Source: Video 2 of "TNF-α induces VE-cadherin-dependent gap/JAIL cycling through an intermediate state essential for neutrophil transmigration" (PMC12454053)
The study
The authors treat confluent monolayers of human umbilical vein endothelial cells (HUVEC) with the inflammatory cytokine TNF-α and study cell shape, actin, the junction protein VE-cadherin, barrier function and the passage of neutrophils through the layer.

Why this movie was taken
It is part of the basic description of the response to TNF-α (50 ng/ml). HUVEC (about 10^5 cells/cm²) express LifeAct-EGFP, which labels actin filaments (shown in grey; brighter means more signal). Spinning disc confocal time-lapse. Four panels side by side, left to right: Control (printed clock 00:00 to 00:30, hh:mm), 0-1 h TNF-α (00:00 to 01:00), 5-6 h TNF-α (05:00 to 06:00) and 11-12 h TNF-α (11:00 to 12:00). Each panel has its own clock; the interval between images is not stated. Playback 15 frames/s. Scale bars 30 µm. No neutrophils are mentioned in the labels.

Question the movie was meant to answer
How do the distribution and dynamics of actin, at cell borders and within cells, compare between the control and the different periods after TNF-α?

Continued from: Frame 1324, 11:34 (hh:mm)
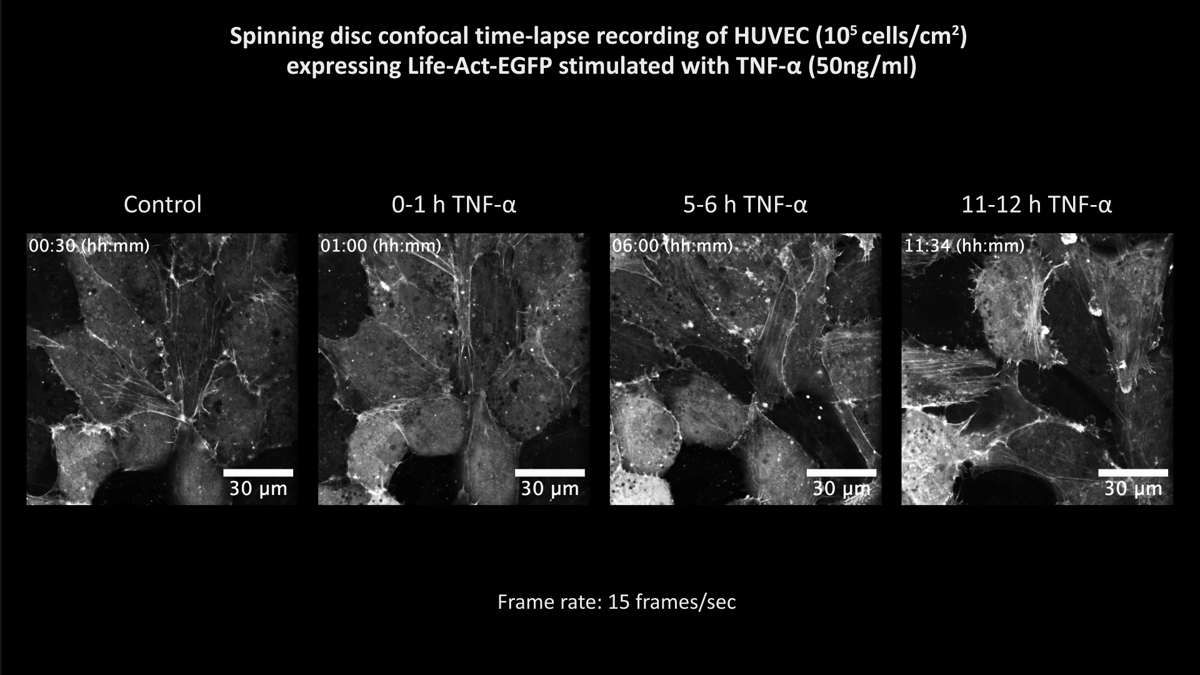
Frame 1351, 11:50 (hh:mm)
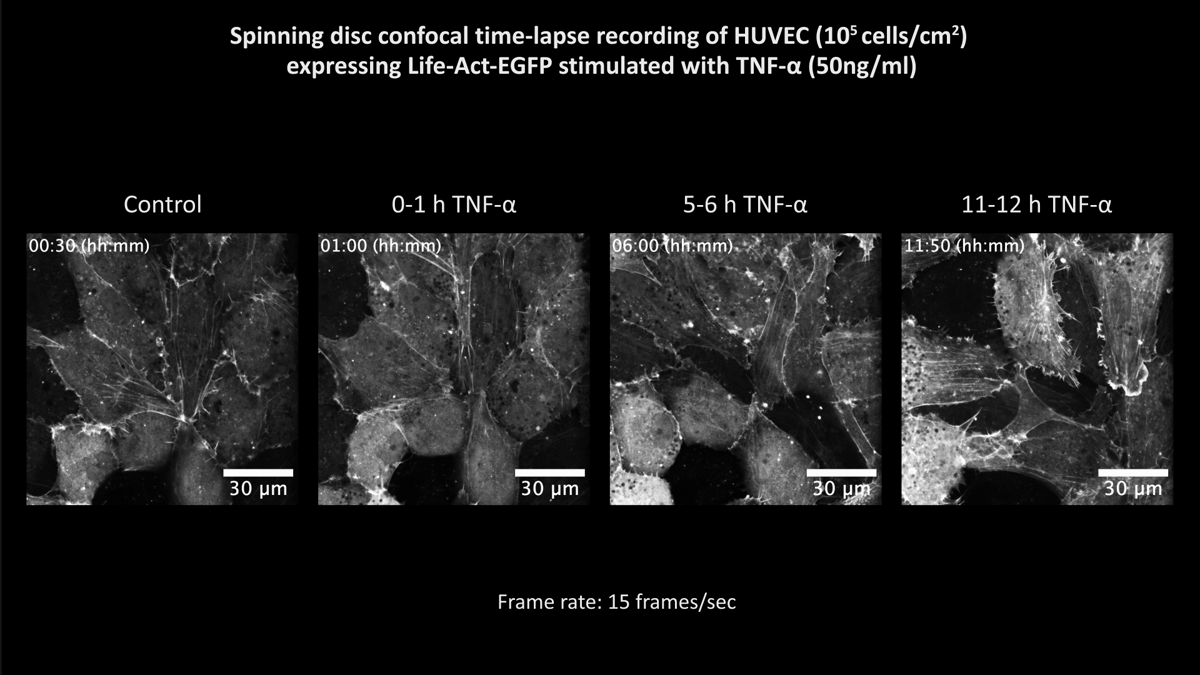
The upper endothelial cell now pairs edge activity with steady movement, although probing alone still does not guarantee progress. It extends its lower right corner, first as a narrow spike at 11:41 and then as a broader spiky margin, gaining about 12 µm by 11:50, while its rear margin follows by about 7 µm. Its fibres splay toward that corner, supporting the idea of new anchorage against which myosin pulls. Its upper-corner bundle lets go of the tapered cell by about 11:41, which may free it to shift.

The tapered cell, by contrast, cycles roughly every five minutes: an actin-rich cup at 11:39, spikes at 11:41, a two-lobed ruffle at 11:43, spikes at 11:46, and a wide scalloped fringe by 11:48-11:50. Its tip advances only a micrometre or two, consistent with repeated, probably Arp2/3-driven bursts that are poorly stabilised.

The star-shaped cell redraws its concave sides while staying tethered to the striated cell's corner, so its tension probably fluctuates. Beyond its right arm, a dimly labelled cell pushes a ruffled lamella into the dark space below the tapered tip, probably covering it. The bright lower cell's border becomes a web of actin strands, perhaps interdigitating or overlapping with its neighbour, but LifeAct cannot show whether VE-cadherin joins them.

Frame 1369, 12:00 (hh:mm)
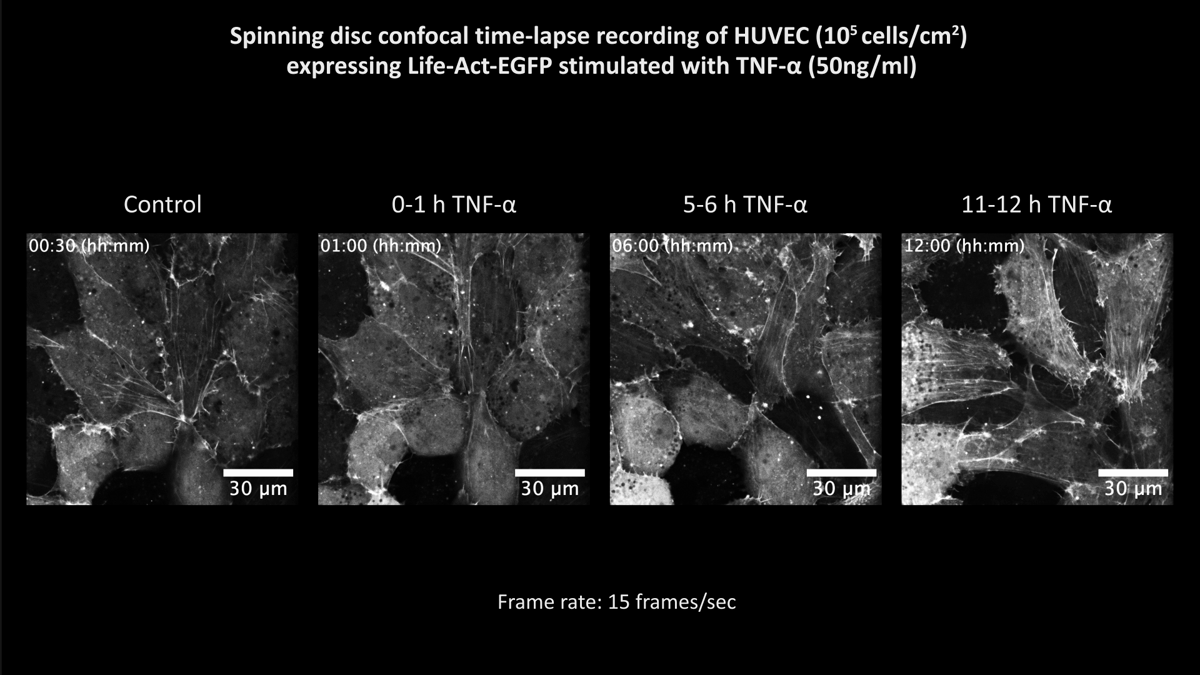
The upper endothelial cell turns its spiky margin into directed migration and reaches the lower flank of the tapered cell, the neighbour whose upper-corner contact with it had broken and re-formed during the hour. Its lower right corner advances steadily until the two actin-rich edges meet or nearly meet between 11:57 and 12:00. Fibres along its inner side align with that path and its body narrows, consistent with Arp2/3-driven protrusion followed by myosin pulling. LifeAct cannot show whether VE-cadherin joins the edges.

The tapered cell still cycles between spikes and ruffles with little advance, so the approach comes mostly from its neighbour. The dim cell's lamella widens just below, until both bright edges border it, so the space between them closes from a third side too. Below, the web of strands resolves into fewer, straighter bundles, and the star-shaped cell's right arm gains a strong one, suggesting sustained tension.

Overall, control cells remodelled borders but largely kept their layout; early TNF-α brought transient border cables, whereas the later periods show protrusion, internal bundles and cell movement. These are single fields, and the control lasts only 30 minutes, so elapsed time may also contribute.

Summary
The endothelial layer balances filaments that secure cell contacts, contractile bundles that pull on them, and protrusions that remake them. In the control (00:00–00:30), cells remodelled borders locally, and one corner retracted about 9 µm, but they kept their polygonal layout, including the shared vertex with its fanned fibres. In the 0–1 h TNF-α panel, the same field consolidated border actin into smoother cables from about 00:10 to 00:28. Lower cables broke up at 00:30–00:34; an upper one returned to near its starting strength by 00:54. The remaining filaments were rearranged, not restored, by 01:00. At 5–6 h, local ruffles and curved bundles preceded rearrangement; between 05:42 and 06:00 one fibre-filled cell pushed across a dim cell to reach new neighbours. At 11–12 h, cells carried spiky, ruffling edges and thick parallel bundles. A black opening closed by about 11:07, an actin bridge parted by about 11:14 and partly re-formed, a lower cell became star-shaped by 11:25, and the upper cell migrated until its edge met or nearly met the tapered cell's flank by 12:00. Later changes probably include TNF-α-induced gene expression.

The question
The movie answers this partly. Control actin is mainly thin, interrupted border lines plus fine internal fibres (00:00–00:30). Early TNF-α transiently strengthens border cables, more than twofold at one border by 00:25, with local loss by 00:54. At 5–6 h, protrusions and internal bundles accompany cell movement (05:42, 06:00). At 11–12 h, parallel bundles dominate several cells, while edges ruffle, retract and advance (11:34, 12:00). The shift in distribution is clear within these fields; attributing it to TNF-α is less secure. There is one field per period, no matched late control, and uneven LifeAct expression, so neither rates nor total actin can be compared between periods. A companion phase-contrast movie of the study helps: TNF-α-treated cells elongate by 5–6 h, whereas cells overexpressing VE-cadherin stay polygonal over the same time, so elapsed time alone is a less likely cause. Junction integrity and barrier function are not shown.

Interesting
First, the cell that crosses the dim one (05:42–06:00) may migrate over or under it, keeping the layer covered while neighbours change. Its movement, about 11 µm in 14 min, is clear; overlap is likely but unproven. Mosaic two-colour membrane labels, z-stacks and tagged VE-cadherin would test this.

Second, early border cables form and disappear within an hour. They might mark a contractile pulse, or the opposite: in HUVEC under flow a similar phase goes with myosin light chain dephosphorylation and a stronger barrier (PMC13137838), and microvascular resistance rises slightly in the first 40 min of TNF (PMC4376850). I am fairly sure of the sequence, not of its cause, since medium addition or focus could contribute. Vehicle controls, phospho-myosin staining, RhoA sensors, ROCK inhibition and simultaneous resistance measurements would help.

Third, at 11–12 h the tapered cell ruffles about every five minutes with little advance, while the upper cell progresses with fibres aligned to its path. Adhesion, rather than protrusion alone, may limit migration. The contrast is clear in these two cells, but its cause is a guess. Imaging paxillin with LifeAct, alongside Arp2/3 or myosin inhibition, could separate the steps.

